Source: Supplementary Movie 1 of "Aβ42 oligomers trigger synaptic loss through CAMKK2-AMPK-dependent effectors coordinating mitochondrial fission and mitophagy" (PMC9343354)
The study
The authors use mouse cortical and hippocampal pyramidal neurons, and human stem cell-derived neurons, to study how amyloid-β 42 oligomers, linked to early Alzheimer's disease, affect dendritic mitochondria and synapses, and which signalling pathways are involved.

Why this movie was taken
It is the control recording for the live imaging of oligomer-treated neurons. It shows a dendritic segment of a primary mouse cortical pyramidal neuron, electroporated at E15.5 and cultured for 21 days. The supplement says it was treated with inverse peptide; the main text calls the control vehicle. The neuron expresses mito-mTagBFP2 (mitochondria), LAMP1-mEmerald (lysosomes) and RFP-LC3 (autophagosomes). The display colours are not stated; by fluorophore they are presumably blue, green and red, with overlap appearing as mixed colours or white. Single panel, confocal time-lapse, one frame every 15 min for 14 h after treatment (57 frames). No scale bar or clock is visible in the frames supplied.

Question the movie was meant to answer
How do the mitochondrial, lysosomal and autophagosomal signals in a dendrite behave over 14 h under control treatment?

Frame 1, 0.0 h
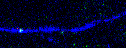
This dendrite belongs to a mature cortical pyramidal neuron, and its energy supply and calcium buffering rest largely on mitochondria stationed along the shaft. In cultured cortical pyramidal neurons of this age, dendritic mitochondria are elongated and occupy about 70% of the dendrite [PMC6258764], and their length reflects a balance between fusion and fission. Damaged pieces can be enclosed by LC3-coated autophagosomes, which fuse with LAMP1-bearing lysosomes for degradation. The study asks whether amyloid-β 42 oligomers disturb this balance; this control neuron shows how the three compartments behave without them.

At the start, the mitochondrial network looks extensive: mito-mTagBFP2 runs almost continuously along the dendrite, thinning or breaking in only a few places, notably midway. Whether it is one long mitochondrion or several lying end to end cannot be resolved here. Degradative organelles are sparse. One strong LAMP1 focus already carries LC3 and overlaps the mitochondrial signal, and a weaker LAMP1 focus, without clear LC3, sits at the midway gap. The strong focus is probably an autolysosome, or a lysosome with an autophagosome against it; overlap with a mitochondrion does not show mitophagy. A separate LC3 speck beside it and the few others are tiny, and similar speckle lies outside the dendrite, so single spots are uncertain. Autophagic load therefore appears low.

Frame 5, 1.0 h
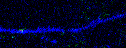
The dendrite keeps its mitochondria and degradative organelles largely in place during the first hour. Mito-mTagBFP2 still marks an extended network. Its patchiness beyond the midway gap varies from frame to frame, and the gap itself looks bridged at 0.5 h and open again at 1.0 h, so neither shows fission or fusion.

The strong LAMP1 focus stays at the same site against the mitochondria, which suggests a stationary lysosome or late endosome, although short trips between 15-minute samples would be missed. LC3 lies within it in every sample, so the two markers were already together rather than meeting now. This fits an existing autolysosome, because RFP-LC3 can stay fluorescent in acidic compartments, or an autophagosome docked on a lysosome; at this resolution the two would look the same. The LC3 speck that lay beside it is absent from 0.2 h, too brief to count as an arriving autophagosome. Mitochondrial cargo is not shown.

The weaker LAMP1 focus at the gap recurs, supporting a real organelle. Other LC3 spots are transient, some outside the dendrite, so they do not show rising autophagy.

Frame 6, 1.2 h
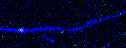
The dendrite holds its arrangement over these 15 minutes. Mito-mTagBFP2 still fills most of the shaft, and the midway gap remains open, with no clear fission or fusion. Small differences in mitochondrial texture are within the noise already seen.

The main LAMP1 focus stays against the mitochondria with LC3 still overlapping it. That persistence favours a lasting association, such as an autolysosome or a docked autophagosome, over a chance crossing, but it does not show that mitochondrial material is being degraded. The weaker LAMP1 focus also remains beside the gap, probably a second, largely stationary endolysosome. Isolated LC3 spots near both ends of the segment are too brief to count as newly formed autophagosomes.

A short mitochondrial profile also lies outside the main shaft in both frames. It probably sits in a neighbouring labelled neurite or a branch partly out of focus; its slight shift could be neurite movement or drift, so it does not demonstrate mitochondrial transport.

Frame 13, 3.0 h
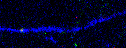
The dendrite is keeping its mitochondria in place three hours into control treatment, with no sign of progressive fragmentation or loss. Mito-mTagBFP2 still runs along nearly the whole shaft. The midway gap narrows and partly fills by 3.0 h, while the mitochondrial signal farther along thins from 2.5 h and is broken by 3.0 h. That stretch is so dim that a thin mitochondrion could look interrupted, so neither change shows fusion or fission.

The main LAMP1 compartment remains at its site against the mitochondria for the whole interval. Its LC3 contribution varies, weak at 1.8 h and clearer again from 2.0 h, as expected from a dim autolysosome or docked autophagosome sampled in noise; it does not show repeated fusion. An LC3 spot beside it at 2.8 h is gone by 3.0 h, so arrival of another autophagosome is unproven. The weaker LAMP1 compartment near the gap recurs but is faint at 3.0 h.

A LAMP1 focus outside the shaft also recurs, probably an endolysosome in another labelled process. Degradative organelles have not visibly accumulated in this dendrite.

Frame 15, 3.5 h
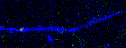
The dendrite continues to hold its mitochondria in place, with no net loss or fragmentation by 3.5 h. The midway gap stays open, while the break farther along is thinly bridged at 3.2 h and sparse again at 3.5 h, so it is probably a thin or dim stretch of mitochondrion rather than a fission site.

The main degradative compartment has not moved. LC3 is again distinct within it, partly side by side with LAMP1. This fits an autophagosome docked on a lysosome or an unevenly labelled autolysosome, though noise could also offset the two signals. The weaker LAMP1 compartment is still beside the gap, supporting a stationary endolysosome. An LC3 spot near it appears only at 3.5 h, too briefly to call a new autophagosome.

Outside the shaft, the short mitochondrial profile goes from elongated to compact, then lengthens slightly. Its mitochondrion may be changing shape, but its neurite tilting or shifting in focus would look the same.

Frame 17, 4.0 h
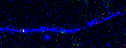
The dendrite's mitochondria remain extended, and the midway gap now looks bridged: mito-mTagBFP2 fills it at 3.8 h and still does at 4.0 h. Two neighbouring mitochondria may have lengthened toward each other or overlapped, but fusion is unproven because this gap has closed and reopened before. A break near the main degradative compartment appears only at 3.8 h, so it does not show fission. The stretch farther along stays thin.

The main compartment keeps its place to within a small shift. LAMP1 and LC3 overlap in a compact spot at 4.0 h, after a broader LAMP1 signal at 3.8 h. This fits one persistent autolysosome or docked pair, with changes in focus and noise altering its apparent size. The weaker LAMP1 compartment is clearer again at 4.0 h. The LC3 spot near it at 3.5 h has not persisted, and new LC3 spots along the distal shaft at 4.0 h resemble isolated ones outside it, so they do not establish autophagosome formation.

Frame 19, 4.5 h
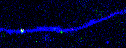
The dendrite keeps its mitochondrial network extended, and by 4.5 h mito-mTagBFP2 is nearly continuous along the shaft. The midway region thins at 4.2 h but stays bridged, and the sparse stretch farther along fills in at 4.5 h. Mitochondria may have lengthened or overlapped there. However, most of the shaft brightens at once while the mitochondrial profile outside it fades, so a better-focused dendrite is likelier than coordinated fusion. This supports reading the earlier breaks as thin or dim mitochondria.

The main degradative compartment stays anchored with only a slight shift. Its LAMP1 and LC3 signals are small at 4.2 h, then larger and lobed at 4.5 h, fitting an unevenly labelled autolysosome or two closely apposed organelles; growth or a new fusion is not shown. The weaker LAMP1 compartment, lost at 4.2 h, returns distinctly at the same site, as expected from a resident endolysosome. An LC3 punctum on the mitochondria just beyond it appears only at 4.5 h, so whether it is an autophagosome remains open.

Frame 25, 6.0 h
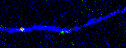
The dendrite keeps its mitochondria extended through 6.0 h, and mito-mTagBFP2 now spans the former midway gap in every sample. This favours lasting overlap or continuity there, although fusion remains unproven. A narrow break farther along is clear only at 6.0 h, so it does not establish fission.

The main degradative compartment stays anchored while its LAMP1 and LC3 signals change from compact at 4.8 h to side by side at 5.0 h, then mixed and lobed. It is probably a cluster of apposed endolysosomes and autophagic vesicles, or one unevenly labelled autolysosome turning in place; noise prevents a choice.

The weaker LAMP1 compartment is now detected in all samples, strengthening the case for a resident endolysosome. Its signal spreads along the shaft at 5.8 and 6.0 h, perhaps because a second vesicle lies alongside or it has become tubular, and it carries no lasting LC3. The LC3 punctum seen beyond it at 4.5 h is gone by 4.8 h, and later isolated spots are equally brief, so autophagosome accumulation is not evident.

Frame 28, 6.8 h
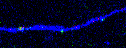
The resident endolysosomes stay put, but a more mobile LAMP1 vesicle may now be passing along the dendrite. The LAMP1 signal spread along the shaft at 6.0 and 6.2 h is a compact focus again by 6.5 h, as a separate focus appears farther along. At 6.8 h that focus is gone and another lies farther still. One endolysosome probably left the midway cluster and travelled away from the main compartment, perhaps on microtubules, though different vesicles sampled 15 minutes apart would look the same. This favours a second vesicle over tubulation at 6.0 h. LC3 touches the resident compartment clearly only at 6.2 h, too briefly to show a docked autophagosome.

The main compartment is compact until 6.5 h, then loosens into mixed LAMP1 and LC3 spots where mito-mTagBFP2 is sparse. Its vesicles may be separating, but one sample shows neither that nor mitochondrial degradation. Several LC3 puncta on the mitochondria at 6.8 h must persist to indicate autophagy. The narrow break beyond the midway region refilled by 6.2 h, so fission is not supported.

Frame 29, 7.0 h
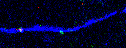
The dendrite's main degradative compartment is intact. LAMP1 and LC3 are again gathered into one compact spot at its usual place, and mito-mTagBFP2 fills in on both sides, so the loosening at 6.8 h was probably noise, focus or brief rearrangement within the cluster, not vesicles separating. An LC3 spot just beside it could be an autophagosome, but similar neighbours have vanished before.

The LC3 puncta on the mitochondria at 6.8 h have not persisted, and two equally bright ones now lie outside the shaft, so they do not indicate a wave of autophagy.

The resident endolysosome keeps its position at the shaft edge, with LAMP1 slightly spread and no clear LC3, which weakens the docked-autophagosome idea. The LAMP1 focus farther along is gone. A travelling vesicle could have left the segment, but its track ends without confirmation.

A gap in the mitochondrial signal near the distal end is new in this sample, and fission cannot be inferred unless it lasts.

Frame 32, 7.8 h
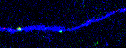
The thick mitochondrial stretch between the main degradative compartment and the midway gap now reaches nearer that compartment. Its near edge stood well away at 7.3 h, and by 7.8 h a lobe of mito-mTagBFP2 has filled about one more shaft width toward it, while the far part has not moved. A mitochondrion is probably extending or sliding along the shaft.

The main compartment stays anchored, with LAMP1 and LC3 together in all three samples. LC3 seems displaced to its outer side, but LC3 lies slightly to that side of the mitochondria all along the shaft, and did so earlier, so channel alignment is a likelier cause than a vesicle docked there. The separate LC3 spot beside it at 7.0 h is gone by 7.3 h. It may have joined the cluster, but fading or leaving would look the same.

The midway mitochondria thin to a narrow break at 7.5 and 7.8 h, which weakens the earlier case for lasting continuity there. The distal gap is still present in every sample, smaller than at 7.0 h and shifted slightly toward the main compartment, which suggests two facing mitochondrial ends that move.

The resident endolysosome stays beside the midway break, compact again and without clear LC3. LC3 puncta elsewhere on the mitochondria remain brief, so autophagosomes are not visibly accumulating.

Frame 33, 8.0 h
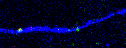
The endolysosome beside the midway gap has probably begun to move. Its LAMP1 focus, at the shaft edge in nearly every recent sample, is missing there at 8.0 h, and a focus of about the same strength sits roughly three shaft widths farther along, beyond the gap and away from the main compartment. Microtubule motors could carry a vesicle that far well within 15 minutes. Alternatively, the resident one dimmed while another vesicle arrived; a weaker LAMP1 focus between the two sites and a speck near the old one leave that open. If it moved, "resident" meant long pauses rather than permanent anchoring.

The main degradative compartment stays in place with LC3 and LAMP1 together, which supports a lasting autolysosome or docked cluster.

Mito-mTagBFP2 bridges the midway break again, while the distal gap remains open as it has since 7.0 h. That persistence favours two separate mitochondrial ends there, although fission is not shown. The LC3 punctum at the near end is gone, and a new one beyond the main compartment is unconfirmed.

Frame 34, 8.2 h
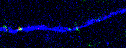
The LAMP1 vesicle that appeared beyond the midway gap at 8.0 h has stayed there, almost unmoved and now overlapping mito-mTagBFP2 more. If it is the former resident endolysosome, it moved once and then paused; in other hippocampal neurons, dendritic lysosomes often stall at actin patches near synapses [PMC6669925]. However, a weaker LAMP1 focus persists between the old and new sites, at the thin midway mitochondria, so two vesicles could have been present all along, with their relative brightness changing.

A diffuse LAMP1 patch with a little LC3 has appeared at the shaft edge near the proximal side of the main degradative compartment. It may be an endolysosome entering the segment, but it needs to recur.

The main compartment stays anchored with LC3 and LAMP1 intermixed. The LC3 punctum beyond it is gone, and another lies farther along; travel or unrelated spots would look alike. Mito-mTagBFP2 bridges the distal gap for the first time since it opened at 7.0 h, so the mitochondrial ends have met or overlapped there; fusion cannot be told apart.

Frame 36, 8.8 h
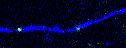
The LAMP1 vesicle beyond the midway gap is now settled there: it appears in every sample since 8.0 h, with only a slight outward shift by 8.8 h. It is probably a paused endolysosome. The weaker focus on the near side is missing at 8.5 and 8.8 h, so that vesicle may have joined the settled one, left or dimmed. LC3 overlaps the settled vesicle at 8.5 h, but by 8.8 h an LC3 punctum lies just beyond it, so lasting autophagosome docking is not shown.

The main degradative compartment stays anchored. At 8.5 h it is elongated, with LAMP1, LC3 and mito-mTagBFP2 all overlapping; by 8.8 h it is compact and the mitochondria thin on both sides. Mitochondria may have pulled back or shifted focus, as at 6.8 h, when the signal recovered; degradation cannot be inferred.

The diffuse LAMP1 patch near the proximal end did not recur, so vesicle entry is unsupported. The midway mitochondrial gap has reopened, while the distal mitochondria remain nearly continuous.

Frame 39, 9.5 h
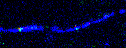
Two neighbouring mitochondria are probably drawing apart between the main degradative compartment and the midway gap. Their mito-mTagBFP2 signals met at a slight step at 8.8 h, thinned there at 9.0 h, and are separated by a gap that is clear at 9.2 h and about two shaft widths wide at 9.5 h. Most of the widening comes from the nearer mitochondrion, whose thick far end withdraws by about one shaft width as its other end fills the thin stretch beside the main compartment. That favours a mitochondrion sliding toward the compartment, although fission of one longer mitochondrion, with its piece then moving, remains possible. The distal gap has also reopened and is wide by 9.5 h, but the older midway gap is bridged at 9.0 h, so general fragmentation is not shown.

The main compartment stays anchored with LAMP1 and LC3 both present, while the mitochondria beside it thin until 9.2 h and return by 9.5 h. This argues against mitochondrial loss there. The LAMP1 vesicle beyond the midway gap has barely moved. LC3 lies on or against it at 9.2 and 9.5 h, possibly a docked autophagosome.

LAMP1 recurs on the distal mitochondria at both times, probably another endolysosome. Two LAMP1 foci near the new gap appear clearly only at 9.5 h, so lysosome involvement there is unproven.

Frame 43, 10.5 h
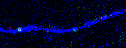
The mitochondria on either side of the new gap have come back together, mainly because the far one advances. Its end moves about one shaft width into the gap between 9.5 and 10.0 h. The thick body of the nearer mitochondrion keeps shifting the other way, toward the main degradative compartment, and leaves only a thin tip at the gap. By 10.5 h mito-mTagBFP2 runs through as a narrow, uneven strand. One mitochondrion sliding while its neighbour follows or stretches explains this better than a lasting break, although focus could contribute and fusion is not shown. The LAMP1 foci there did not hold a stable position, further weakening a lysosomal role.

The distal gap closes too: mitochondrial signal bridges it at 9.8 h and fills it by 10.2 h, so that separation was also reversible.

The main compartment stays anchored as the mitochondrion reaches and overlaps it, and is compact at 10.5 h with LC3 still mixed with LAMP1. Overlap with a passing mitochondrion therefore need not mean cargo. The settled LAMP1 vesicle beyond the midway region also stays. LC3 overlaps or touches it through 10.0 h, then weakens, so an autophagosome may have docked, dimmed or left. A break in the mitochondria just beyond that vesicle appears at 9.8 h, persists through 10.2 h and narrows by 10.5 h. LAMP1 recurs on the distal mitochondria, strengthening the case for another paused endolysosome.

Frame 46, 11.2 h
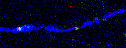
The distal mitochondria part at a new site. At 11.2 h a clear gap in mito-mTagBFP2 opens between the midway region and the earlier distal gap, where signal was continuous at 10.8 h and only thin at 11.0 h. The earlier distal gap stays filled. LAMP1 lies on the mitochondria beside the new gap, where it has recurred before, but one sample shows neither fission nor a lysosomal role.

The mitochondria that rejoined stay in contact or close to it: mito-mTagBFP2 joins them at 10.8 and 11.0 h, then thins to a faint, partly broken strand by 11.2 h. The thick nearer mitochondrion has moved further and now overlaps the main degradative compartment, so the strand may be its stretched or retracting tip.

The main compartment does not move with it. LAMP1 and LC3 overlap through 11.0 h, then lie side by side at 11.2 h, with LC3 on the proximal side, which fits a cluster or an autolysosome turning in place.

The settled LAMP1 vesicle beyond the midway region also holds its place. Mitochondria thin around it at 11.0 h and partly return by 11.2 h, so degradation is not shown. An LC3 spot beside it at 11.0 h gives way to slight overlap at 11.2 h, possibly renewed docking. The other LC3 puncta on the mitochondria at 11.0 h do not persist, so autophagosomes are not accumulating.

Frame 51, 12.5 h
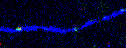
The mitochondria on either side of the newer distal gap stay apart. The gap that opened at 11.2 h is widest at 11.8 h, thinly spanned at 12.0 h and interrupted again at 12.2 and 12.5 h, moving slightly toward the midway region as the far mitochondrion's tip advances. This favours two separate mitochondrial ends, although a dim connection could be missed. The earlier gap, nearer the end of the segment, remains closed. LAMP1 recurs around the newer gap and is clearest at the far mitochondrion's tip from 12.0 h. Weak LC3 also recurs between the ends from 11.8 h, so an autophagosome or endolysosome may be lingering there. The LC3 spots are small and similar ones lie outside the dendrite, so mitophagy and fission are not shown.

The mitochondria near the main degradative compartment have stayed joined or overlapping: mito-mTagBFP2 fills the broken strand seen at 11.2 h by 11.5 h, with only a brief thinning at 12.0 h. The thick mitochondrion has stopped advancing and still overlaps the compartment.

The main compartment stays anchored and broadens by 12.5 h, again fitting a cluster that rearranges. The settled LAMP1 vesicle dims at 12.0 h, then recovers at its site beside thin mitochondria. The LC3 puncta elsewhere do not persist.

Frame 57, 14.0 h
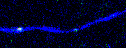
The mitochondria on either side of the newer distal gap have come together. A thin mito-mTagBFP2 strand crosses it by 12.8 and 13.0 h, and the shaft stays nearly continuous there from 13.2 h to 14.0 h. As the gap closes, the thick mitochondrion on its near side becomes slimmer, so mitochondria have probably stretched or slid into overlap. Fusion would look the same, and focus may contribute. LAMP1 at the far tip and LC3 in the gap do not hold their positions, weakening the idea of a lingering degradative organelle there.

The main compartment stays anchored under the thick mitochondrion. Its LAMP1 signal averages about a fifth higher since 11.8 h than at 4.5 to 6.8 h, while its LC3 is unchanged, so lysosomal membrane may have gathered there without more autophagosomes; focus or label expression could also explain it. Cargo is unproven. The settled LAMP1 vesicle also remains. LC3 is brightest on it at 12.8 and 13.8 h, but on average stays several-fold above the rest of the shaft, so it may be an amphisome or autolysosome. Mitochondria just before it thin, break at 13.8 h and largely reconnect by 14.0 h.

Over 14 h, this control dendrite therefore moves and remodels its mitochondria reversibly, without visible net loss, lasting fragmentation or autophagosome build-up.

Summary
A mature pyramidal neuron stations long mitochondria along its dendrites, and LC3-coated autophagosomes deliver worn material to LAMP1-bearing lysosomes. In this control dendrite, mito-mTagBFP2 filled most of the shaft from 0 to 14 h. The mitochondria moved and changed reversibly. The midway gap at 0 h was bridged by 3.8 h and reopened at times later. From about 7.5 to 11.2 h a thick mitochondrion shifted toward the main degradative compartment and came to overlap it. A gap opened behind it (9.2 to 9.5 h), then narrowed to a strand by 10.5 h as the next mitochondrion advanced. Two separate distal gaps also opened and closed: one, nearest the thin end, came and went from 7.0 h until about 10 h; the other lasted from 11.2 h to about 12.8 h. Mitochondrial ends probably retracted, slid or extended into overlap; fusion, fission and focus changes could not be fully separated.

One LAMP1 compartment stayed put throughout, with LC3 in every sample, probably as an autolysosome or vesicle cluster. A second LAMP1 vesicle sat beside the midway gap until 7.8 h; from 8.0 h one of similar strength lay about three shaft widths farther along and remained there to 14.0 h, carrying weak LC3. Other LC3 puncta were mostly brief.

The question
The movie answers the question partly. Under control treatment, mitochondria remain extended, with local gaps that open and close but no visible net loss or progressive fragmentation (compare 0.0, 4.0, 9.5 and 14.0 h). All markers in the shaft look stronger from 4.5 h, when the dendrite probably came into better focus; after that, mitochondrial signal falls by less than a tenth. Lysosomal signal is sparse and mostly stationary: one compartment persists throughout, and a second focus changes site between 7.8 and 8.0 h. Autophagosomal signal recurs mainly at these two compartments. Other bright LC3 spots are about ten times denser on the shaft than outside it, so many probably come from the dendrite, but they rarely last two samples and stay near two per sample from 4.5 h on, so autophagosomes do not visibly accumulate. Mitophagy is neither shown nor excluded, because overlap does not identify cargo. This is one dendrite sampled every 15 min, so it cannot establish typical behaviour or treatment effects. The companion oligomer movie already shows several mixed LAMP1 and LC3 foci and mitochondrial gaps in its first frame, so comparing the two dendrites cannot isolate the treatment.

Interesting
First, a degradative compartment holds one dendritic site for 14 h, even while a mitochondrion slides into overlap with it. It is therefore probably tethered to something other than that mitochondrion. In hippocampal neurons, actin patches near synapses stall lysosomes, with myosin Va as a tether [PMC6669925]; whether that applies here is a guess. A postsynaptic marker, an actin probe, a pH-sensitive lysosomal probe and a mitophagy reporter would test this.

Second, a LAMP1 vesicle may pause for hours, then relocate within 15 min (7.8 to 8.0 h) and pause again, suggesting regulated release to motors. Confidence is moderate: the old focus vanished as one of equal strength appeared, but one vesicle could have dimmed as another arrived. Photoconverting LAMP1 and imaging every few seconds, with and without motor inhibition, would follow its identity.

Third, a dendritic mitochondrion appears to creep over hours, and its neighbour follows it (9.2 to 10.5 h), perhaps adjusting local coverage without fission. In intact mature retina, dendritic mitochondria all but stop moving [PMC4749546], so such slow shifts may be a feature of culture or need long recordings to see. Confidence is moderate that the shift and the gaps are real and low about mechanism. Photoactivated matrix fluorescence would follow one mitochondrion and reveal content sharing if ends fuse; z-stacks with a dendrite fill would exclude focus changes.

